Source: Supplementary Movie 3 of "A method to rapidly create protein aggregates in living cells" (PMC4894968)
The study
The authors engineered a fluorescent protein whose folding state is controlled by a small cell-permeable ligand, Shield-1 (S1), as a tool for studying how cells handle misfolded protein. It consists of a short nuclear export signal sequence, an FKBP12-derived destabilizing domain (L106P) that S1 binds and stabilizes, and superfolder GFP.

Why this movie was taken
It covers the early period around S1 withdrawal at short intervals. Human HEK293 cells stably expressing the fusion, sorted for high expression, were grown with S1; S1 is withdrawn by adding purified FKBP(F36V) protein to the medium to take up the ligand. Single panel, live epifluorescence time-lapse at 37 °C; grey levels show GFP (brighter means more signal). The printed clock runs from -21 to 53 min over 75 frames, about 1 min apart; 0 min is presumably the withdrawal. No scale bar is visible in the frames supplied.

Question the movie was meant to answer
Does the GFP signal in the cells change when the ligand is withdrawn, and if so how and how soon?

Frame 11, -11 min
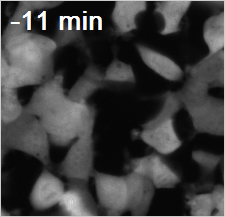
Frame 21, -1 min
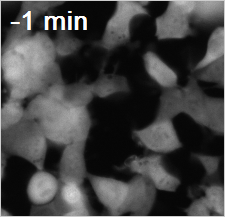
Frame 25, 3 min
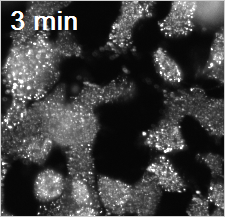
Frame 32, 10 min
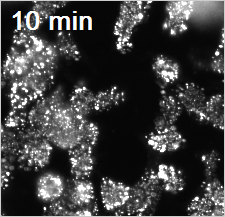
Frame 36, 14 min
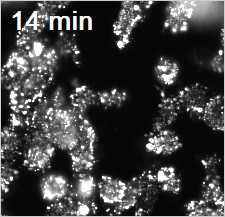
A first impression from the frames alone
Soluble reporter becomes fine foci across almost the whole field within about one frame of ligand withdrawal. Frames: cells are smooth at 0 min, fine foci are present at 1 min by the earlier notes, and by 2 to 3 min nearly every cell is speckled while the cytoplasm between foci dims. Established: the L106P domain is unstable without S1, and superfolder GFP folds robustly. Inference: ligand efflux to an extracellular protein sink, domain unfolding and assembly must all finish within about a minute. That is fast for a change driven from outside the membrane, and it suggests assembly without any lag that 1-min sampling can resolve. No cell with clear reporter signal escapes.

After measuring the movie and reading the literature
Ligand removal makes reporter clump within minutes
When the stabilizing drug is taken away, the smooth green protein breaks up into tiny clumps over about three movie frames (10, 52 and then 59 of 59 sampled patches), as the paper itself reports, but its movie and its figure time the same images differently, so "within one minute" cannot be claimed.

What cannot be tested comes first. No movie has a mock addition, a marked addition time, or frames faster than one per minute. So whether ligand efflux, unfolding and assembly finish within a minute is open, and the counts here speak against 'almost the whole field within one frame'.

What is seen is clear. Cells carrying the ligand-stabilized GFP fusion are evenly filled while Shield-1 is present. After the sink is added, the protein gathers into many small foci and the cytoplasm between them darkens. Texture rises from 0.045 to 0.063, 0.121 and 0.159 over three frames, and the darkest local levels fall from 86 to 59 grey units by 8 min. Saturation and scaling do not explain it. Foci follow withdrawal in 3 of 3 other withdrawal movies and are absent in 2 of 2 with Shield-1 kept; giving Shield-1 back restores diffuse signal.

The onset is staggered. Of 59 patches in this field, 10 are speckled at 1 min, 52 at 2 and 59 at 3, and neighbouring cells differ visibly. A 4.2-pixel jump between printed -1 and 0 probably marks the addition, and the next frame is still smooth. Brightness does not predict the order. The nuclear version starts at 5-6 min, in another line.

The clock itself is in doubt. Fig. 1d shows these frames with other times: panels marked -2, 1, 4 and 7 min match, by eye, movie frames marked -1, 0, 1 and 2. On that clock most cells are speckled only at 7-10 min. Methods give no interval. Most comparisons of cell motion and texture with Movies 1, 2 and 4 fit 1 min per frame better, and Fig. 3c, with the same labels, matches its own movie. Some measures are neutral or point the other way: motion at lag 10 after withdrawal, one 24-min value in Movie 1, and area-weighted spot size. I put the movie clock at about 70%.

The explanation, ligand loss then unfolding and aggregation, is the paper's own: 'on the order of seconds' and 'within minutes', citing this movie, with expression dependence too. A 2024 paper on the same system repeats 'second to minutes'. The mechanism steps remain inferred. The finding is ordinary for this paper; what is left is a caution not to quote one minute as the onset until the two clocks are reconciled.

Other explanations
1) Frames truly 3 min apart, Fig. 1d right (about 30%): onset takes about 4-10 min. For: the published labels, and the neutral measurements above. Against: motion and texture comparisons.
2) Handling or medium-addition artefact (about 3%): for, the jump at addition and no mock control; against, foci persist and coarsen, and S1 re-addition brings diffuse signal back.
3) Refocus, rescaling or saturation (about 1%): against, frame 22 after the jump is smooth, saturation starts at frame 24, mean is flat.
4) Assembly without nucleation lag: not resolvable; frame 22 is smooth and onset is staggered. Nuclear reporter begins at 5-6 min, in another line, compartment and display.
5) Sink added several minutes before printed 0: disfavoured, as the only jump is between frames 21 and 22, but an addition that left no jump is not excluded.

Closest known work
Nearest: the source, PMC4894968 (opened): same movie and same claim; only the figure's time labels differ. PMC11648907 (opened at matching passages): same agDD-GFP system; says unfolding and assembly occur 'immediately (in second to minutes)' after washout, citing earlier work, and calls it synchronous; amorphous aggregates by cryo-ET at 10 min; about 3-fold more aggregates in high than low expressers at 30 min. It gives no minute-by-minute onset in the passages read. PMC11398357 (its preprint) and PMC3440426 (Shield-1 domain in other compartments) not opened, abstracts only. What is left as new: no biology; only the clock disagreement between Fig. 1d and Movie 3, and a patch-level description of staggered onset.

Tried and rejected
Brightness as predictor of onset: no relation (rho -0.10). Normalized texture correlates negatively with brightness (rho about -0.5 at 1 min), but already at 0 min (-0.52), so it reflects thickness or noise; it gives no support for brighter cells going first. Texture measures dominated by edges or the frame border were replaced. Pixel matching to Fig. 1d was impossible, as the figure file is not in the sandbox; matching is by eye. Texture and spot size as clocks depend on display scaling. Nuclear S1-on Movie 5 is partly saturated; only its flatness over time was used.

